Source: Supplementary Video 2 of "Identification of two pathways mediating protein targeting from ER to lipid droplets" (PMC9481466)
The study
The authors use cultured Drosophila S2R+ cells to study how proteins made in the endoplasmic reticulum (ER) reach the surface of lipid droplets (LDs), using RNAi and live confocal imaging. GPAT4 is a lipid-synthesis enzyme. Tango1 and Sec23 are components of ER exit sites.

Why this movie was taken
It is a cell–cell fusion assay. Wild-type cells carrying a viral fusion protein and soluble mCherry were mixed with Tango1-RNAi cells expressing Halo–GPAT4 and Sec23–eGFP and kept in 1 mM oleate for 8 h. A brief low-pH pulse starts fusion (00:00), so wild-type contents, including Tango1, can enter the depleted cells. Top row, left to right: mCherry (fusion control); Halo–GPAT4; Sec23–eGFP (white) with LDs (blue); merge of GPAT4 (green), Sec23 (magenta) and LDs (blue). Bottom row: enlargements of the boxed area for the last three panels (bottom left is empty; the enlarged merge appears to lack blue). Clock in mm:ss, 00:30 to 07:00 in the frames supplied. Scale bars 5 µm (top), 1 µm (bottom).

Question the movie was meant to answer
After fusion, does the distribution of GPAT4 change, when and where, and how does it relate to Sec23 and LDs?

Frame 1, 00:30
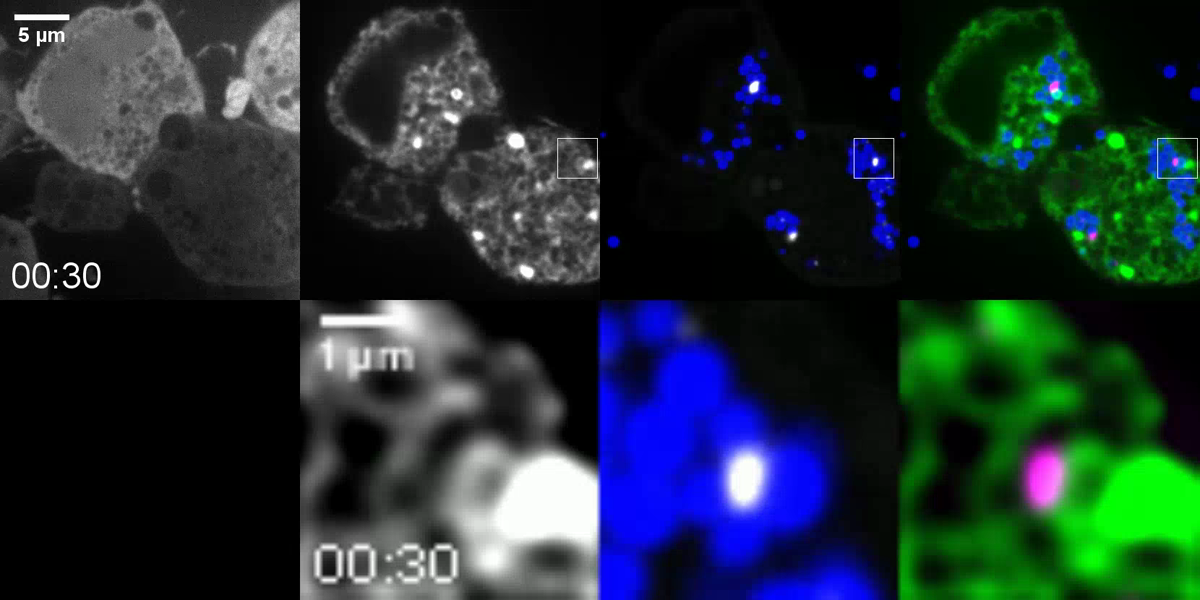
GPAT4 makes the first committed intermediate of glycerolipid synthesis and is held in the membrane by a hydrophobic hairpin, which can sit in the ER bilayer or in the monolayer around an LD. Earlier work in these cells showed GPAT4 reaching LDs hours after oleate loading, apparently through membrane continuities with the ER. Sec23 belongs to the COPII coat at ER exit sites, and Tango1 organises those sites. Fusion tests whether resupplied Tango1 lets ER-retained GPAT4 move onto existing LDs, and whether it does so near exit sites.

For now, most GPAT4 remains in the ER: it forms a reticular network through the boxed cell, and most clustered LDs lack a clear GPAT4 rim. Some GPAT4 also sits in very bright bodies of unknown nature, which should not be taken for coated LDs. Sec23 is confined to a few puncta, and the boxed one abuts LDs. A faint GPAT4 arc already borders the LD beside it, either ER wrapped around the droplet or early delivery.

The boxed cell holds much less mCherry than its upper neighbour, so little wild-type cytoplasm has visibly entered it. That neighbour contains both mCherry and GPAT4, so it has probably already mixed with a wild-type cell.

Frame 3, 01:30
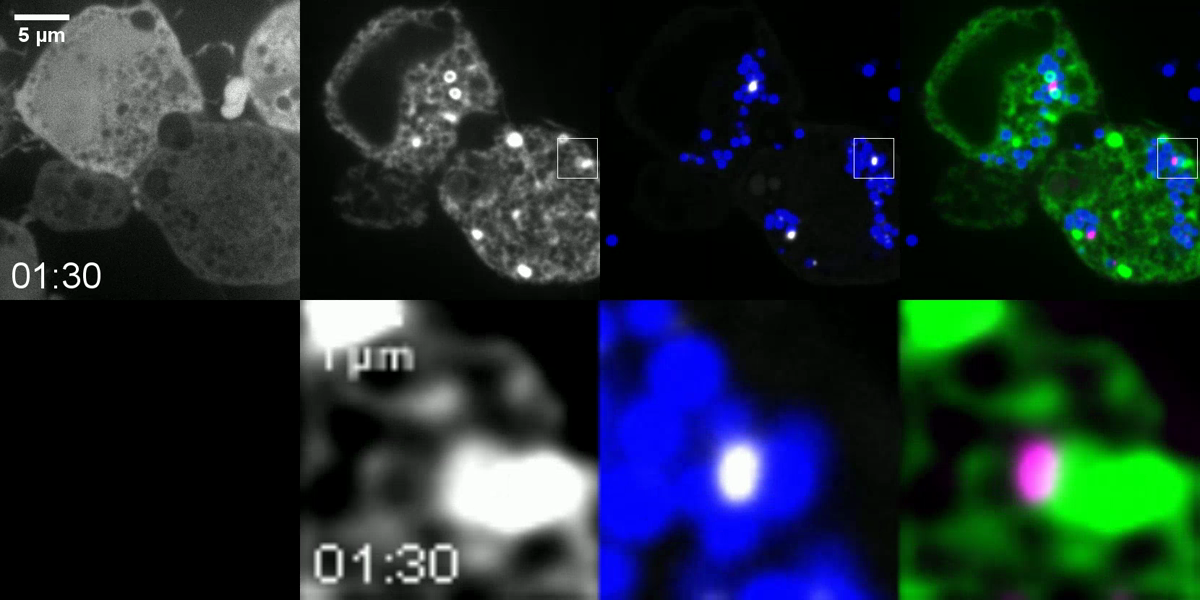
Cytoplasmic mixing is now reaching the boxed cell: its mCherry has risen by about a third, as has that of the small neighbour, so soluble wild-type contents are entering through fusion pores. Tango1 is not labelled, and as an ER membrane protein it may arrive on a different schedule.

GPAT4 is already moving onto LDs in both cells. In the upper, mCherry-rich cell, a bare LD gains a weak closed rim by 01:00 and an intense one by 01:30, so two ringed LDs now flank its Sec23 punctum while most of the cluster stays bare. In the boxed cell, an LD at the edge of the boxed cluster, uncoated at 00:30, also carries a distinct GPAT4 ring by 01:30. Closed rims fit entry into the LD monolayer better than ER lying alongside, and the selectivity suggests local access, probably through ER–LD membrane bridges.

GPAT4 also rises over the LD touching the boxed Sec23 punctum, to about twice the ER level on the side away from the bright GPAT4 body that abuts it. The enlargement is saturated and merges the two, but the full-cell view separates them, so this LD is probably loading as well. Elsewhere GPAT4 remains reticular, so the ER pool is not visibly depleted.

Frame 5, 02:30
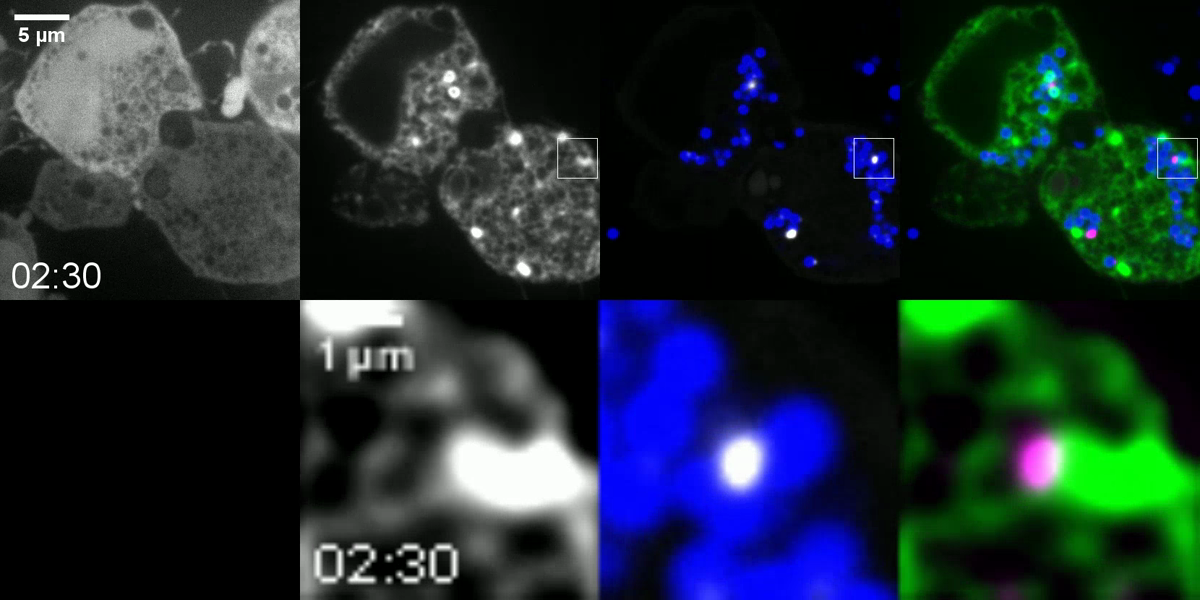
GPAT4 now coats the LD touching the boxed Sec23 punctum. At 02:00 the full-cell view, which is less saturated than the enlargement, resolves a closed GPAT4 ring around this droplet, brightest where a GPAT4-rich body abuts its outer side. The ring stands at about twice the ER level even on the side away from the body, and it has strengthened since 01:30, as expected if GPAT4 has entered the monolayer and spread around it. The Sec23 punctum sits against the ring, on the side opposite the bright body, so the movie does not tell us which contact supplied the GPAT4.

By 02:30 the focal plane has shifted and brings in a second, bare LD that lies partly over the coated one. The GPAT4 crescent now seen cups this second droplet; it is probably the bright body and the coated LD beneath it, so it is not evidence that the coat broke up.

The newly ringed LD at the edge of the boxed cluster keeps its coat, closed at 02:00 and more filled at 02:30. In the upper cell, both GPAT4-ringed LDs keep their coats beside the Sec23 punctum, as expected for stable insertion, while most of the cluster remains bare. The boxed cell's mCherry is still rising but well below its upper neighbour's, and its ER keeps plenty of GPAT4.

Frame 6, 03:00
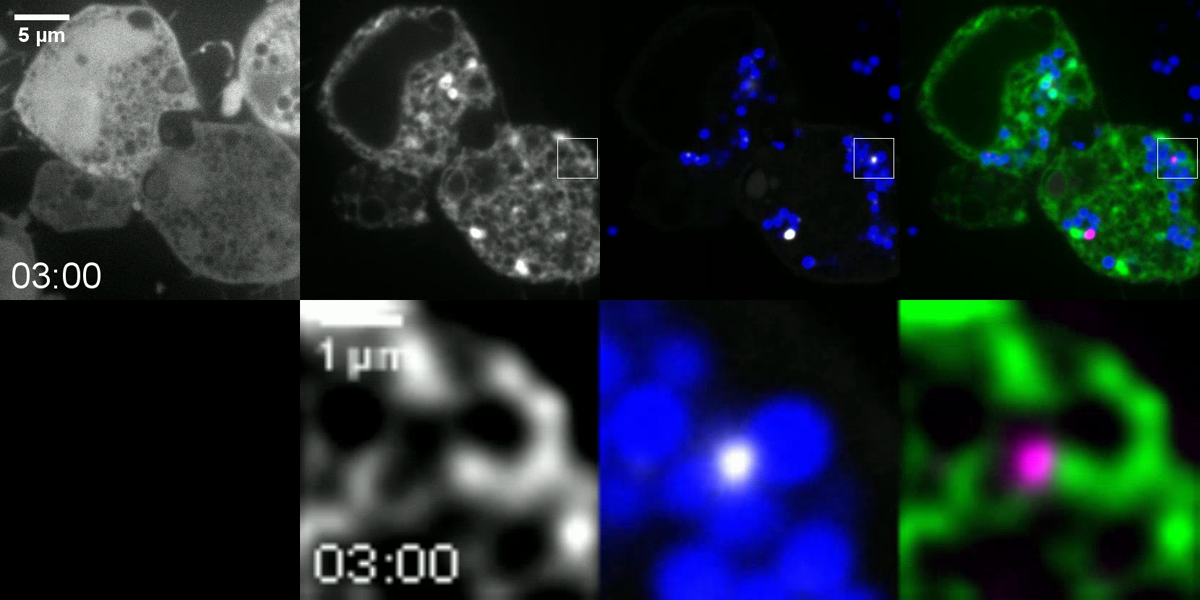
The LD now in view beside the boxed Sec23 punctum is the second, still uncoated droplet, because the optical section has moved away from the GPAT4-coated one. The coated LD and its bright GPAT4 body go out of focus together and leave only a weak haze below the bare droplet. Their disappearance therefore does not show that GPAT4 left an LD. The same shift explains why Sec23 almost vanishes in the upper cell, weakens in the box, and why several bright GPAT4 bodies fade in both cells at once.

Around the bare LD, GPAT4 forms a thin, beaded arc on the lower and outer sides, open toward the Sec23 punctum. Its brightness is not far above that of ER elsewhere and includes blur from the coated LD below, so ER wrapped around the droplet explains it better than entry into the monolayer. Sec23 still touches the LD at this resolution.

In the upper cell, the two coated LDs look more like solid spots, as sections nearer their caps would. An LD near the boxed cell's lower edge is sharply in focus and has no GPAT4 rim, so it is a clear example of an LD not yet loaded. The reticular GPAT4 pool persists, and mCherry keeps rising.

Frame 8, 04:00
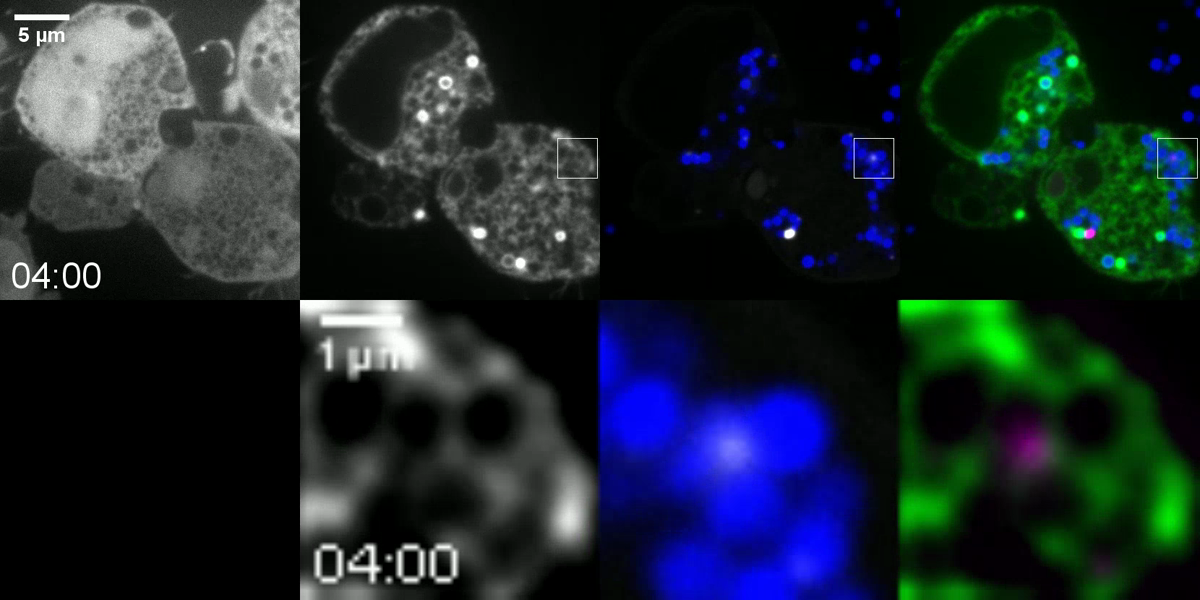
GPAT4 begins to coat the LD near the boxed cell's lower edge. At 03:30 this droplet is in focus and bare; at 04:00 it has a thin, closed GPAT4 rim about twice as bright as the ER, while its neutral-lipid signal is unchanged. The focal plane shifts in this interval, but a coat in the monolayer should show as a rim at almost any section through the droplet, so this is probably an early step of real loading. A small Sec23 punctum lay on this LD's edge until 02:30 but is not in the present section.

The LD beside the boxed Sec23 punctum still has no stable coat. At 03:30 its GPAT4 arc persisted and reached further round the droplet; by 04:00 it had faded to the level of the surrounding ER, leaving a dark LD in a weak reticulum. The arc was therefore probably closely apposed ER. Sec23 also dims but stays beside the LD, so the exit site probably did not disassemble.

The new plane resolves one LD in the upper cell with a closed GPAT4 rim, supporting true coating there. Another bright body in the boxed cell looks hollow at 04:00, so some of the "bodies of unknown nature" may be densely coated LDs, although when they were loaded is unknown. Most LDs remain bare and ER GPAT4 persists.

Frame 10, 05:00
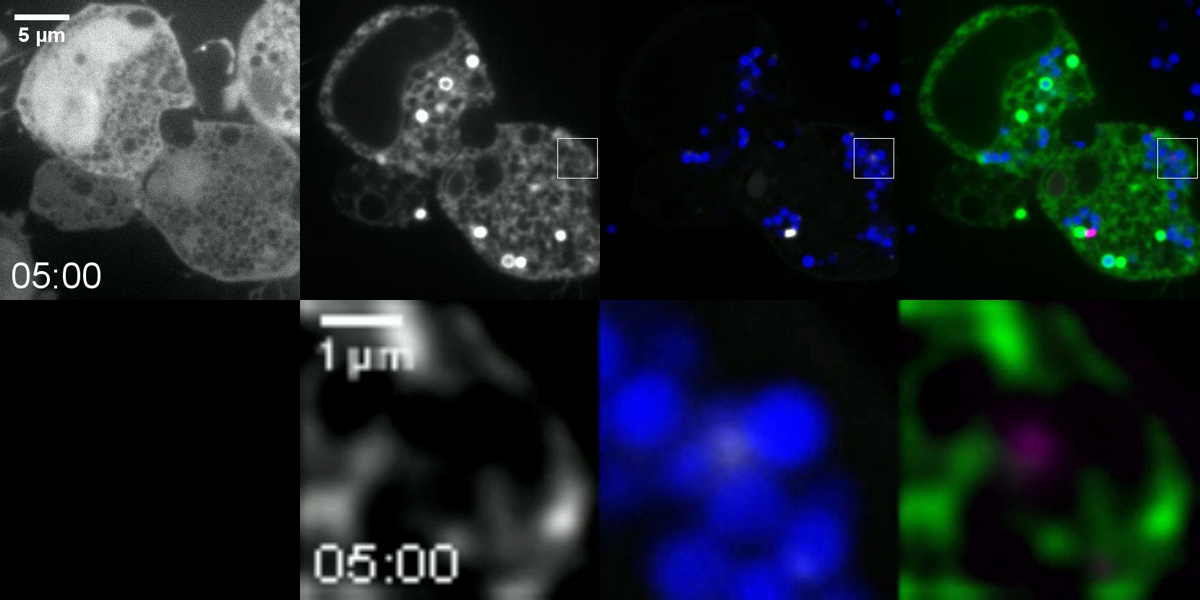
GPAT4 loads quickly onto the LD near the boxed cell's lower edge, the clearest delivery so far. Its closed rim rises from about twice the ER level at 04:00 to more than three times by 04:30 and stays high at 05:00. The focal plane barely changes, and both the droplet's lipid signal and the surrounding ER stay constant, so focus cannot explain the gain. Fast, even growth around the whole circumference is what entry into the monolayer predicts. In earlier fusion experiments that restored Arf1/COPI, GPAT4 likewise loaded selected pre-existing LDs within minutes, after a variable lag (PMC3913038).

The LD beside the boxed Sec23 punctum does the opposite: the ER around it thins or shifts. The GPAT4 strand separating it from its neighbour weakens at 04:30, and by 05:00 a GPAT4-poor gap spans both droplets and the Sec23 punctum. This supports reading the earlier arc as apposed ER. Sec23 brightens at 04:30 and dims again by 05:00 without leaving the LD, so small depth changes probably explain the swing.

The upper cell's ring persists, while a bright GPAT4 body beside a large Sec23 structure in the boxed cell stays solid, so it cannot be called a coated LD. Boxed-cell mCherry rises only slightly, so exchange has slowed, and most LDs remain bare.

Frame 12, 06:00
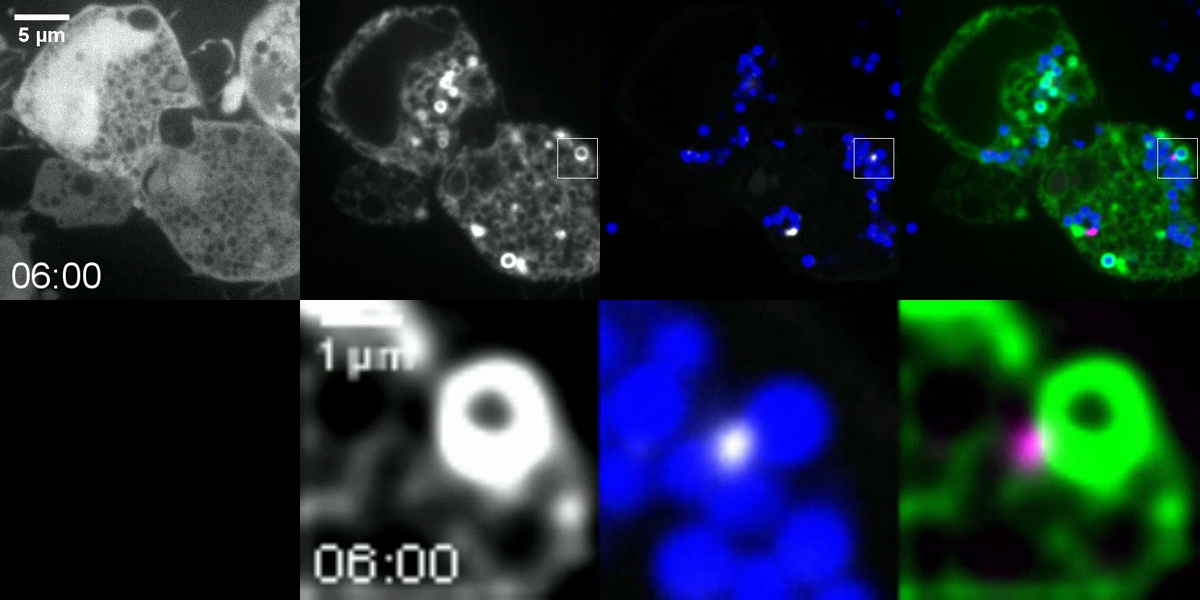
GPAT4 now coats the boxed LD. A droplet that lacked a rim at 05:00 has a thin, closed GPAT4 ring at 05:30 and an intense one by 06:00, while staying in place. The first step, at nearly constant focus, takes the rim from the ER level to almost twice it all around, as monolayer insertion predicts and unlike the earlier open arcs. Sec23 touches the ring throughout, so GPAT4 may enter through an ER–LD membrane bridge close to this exit site, though the ring is already closed when first seen. The LD on the other side of the Sec23 punctum stays uncoated, which suggests that each LD must gain its own connection.

The focal plane shifts at 06:00: Sec23 sharpens and several GPAT4 bodies fade. Part of the sudden gain at 06:00 may therefore be focus, and the bulge on the ring's lower side may come from the coated LD below it. Saturation exaggerates the rim's thickness.

Delivery is not confined to this droplet. The LD at the lower edge keeps brightening, another LD at the edge of the boxed cluster becomes GPAT4-bright, and in the upper cell a bare pair of LDs and one near the cluster's far end acquire thin rims, though the focal change makes their timing uncertain. Boxed-cell mCherry still climbs slowly, and its ER retains GPAT4.

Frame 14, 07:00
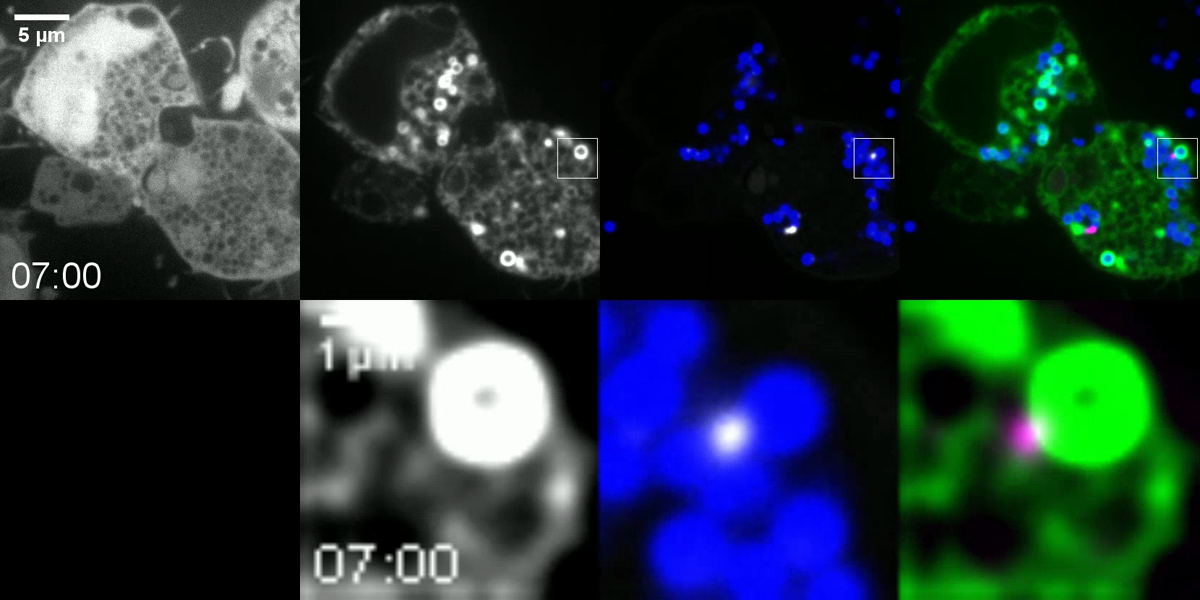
GPAT4 keeps accumulating on the boxed LD, so the ring that appeared at 05:30 is a lasting, growing coat and not another passing ER arc. At 06:30 the section closely matches that of 05:30, yet the rim is more than half as bright again, so focus does not explain the growth. The coat evens out into a near-circle by 06:30, as expected if GPAT4 spreads through the monolayer, and is brighter still by 07:00. The shrinking dark centre is saturation and blur from a brighter rim, not GPAT4 entering the oil core: the droplet keeps its size, and the full-cell view still shows a ring. Sec23 dims briefly at 06:30 but remains on the same edge, so supply through a bridge near this exit site remains plausible, though no bridge is resolved.

More LDs load at the same time. In the upper cell, the pair that had just gained thin rims brightens to more than three times the ER level, and a separate LD, bare at 06:00, is coated by 07:00. Only a faint Sec23 spot lies beside the pair in this section. The LD on the other side of the boxed Sec23 punctum stays bare amid GPAT4-containing ER, which again points to access, not supply, as the limit. mCherry still rises slowly. Restored Tango1 is a plausible trigger, but it remains unseen.

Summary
GPAT4 is made in the ER and can transfer into the monolayer of an LD, where it supports glycerolipid synthesis. After fusion was triggered, wild-type mCherry entered the boxed cell and kept rising to the end, about 2.6-fold from 00:30 to 07:00, most of it after 01:30. GPAT4 stayed mostly in the ER, and most LDs stayed bare, but a growing minority became coated.

Loading came one LD at a time. Between 00:30 and 02:00, closed GPAT4 rims appeared on an LD beside the upper cell's Sec23 punctum, on an LD at the edge of the boxed cluster, and on the LD touching the boxed Sec23 punctum. The focus then moved to a second, bare LD at the same punctum. An LD near the boxed cell's lower edge, bare at 03:30, had a thin rim at 04:00 and a bright one by 04:30. The second boxed LD, bare at 05:00, was ringed at 05:30 and still brightening at 07:00. Several upper-cell LDs gained rims from about 06:00. This fits GPAT4 entering monolayers, probably through ER–LD membrane bridges, although no bridge was resolved.

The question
Yes: GPAT4 distribution changes, from ER only to ER plus selected LDs, starting by 01:00–01:30 and continuing past 05:30. Frames at matched focus show several of these gains, so they are not focus effects alone. Two LDs in the box and one in the upper cell loaded while touching a bright Sec23 punctum, which fits delivery next to exit sites. Other loading LDs had only a small or faint Sec23 spot, or none in the section, so the link is not shown for all. The entry point cannot be placed at Sec23, because rims are already closed or evenly spread when first seen. The movie does not show that Tango1 caused the change, because Tango1 is unlabelled and no unfused or Tango1-depleted fusion partner is shown.

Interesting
1. The same boxed Sec23 punctum touched an LD coated by 02:00, a second coated from 05:30, and a third that stayed bare. Contact with an exit site alone seems insufficient; a missing factor or bridge may be limiting. Confidence: moderate. Test: label Tango1 and image faster in 3D, then use correlative electron tomography at ring onset.

2. Each LD waited a different time and then loaded within about 1–2 min, beside LDs that stayed bare. When Arf1/COPI was restored by fusion, GPAT4 targeting also followed a lag of 1–25 min and then took a few minutes (PMC3913038). Switch-like access for each LD may be a general feature. ER GPAT4 signal fell by about 14% in both cells, which could be bleaching, focus or transfer. Confidence: moderate, given saturation and focus shifts. Test: unsaturated 3D imaging of many LDs, and bleaching the ER or the ring to see whether supply continues.

3. The upper cell had a ringed LD at 00:30, and some very bright GPAT4 bodies stayed solid while a few looked hollow. Some LDs may have been coated before or very soon after fusion, through incomplete knockdown or earlier mixing; the solid bodies may be membrane aggregates. Confidence: low. Test: 3D imaging before the pulse, and electron microscopy of the bodies.

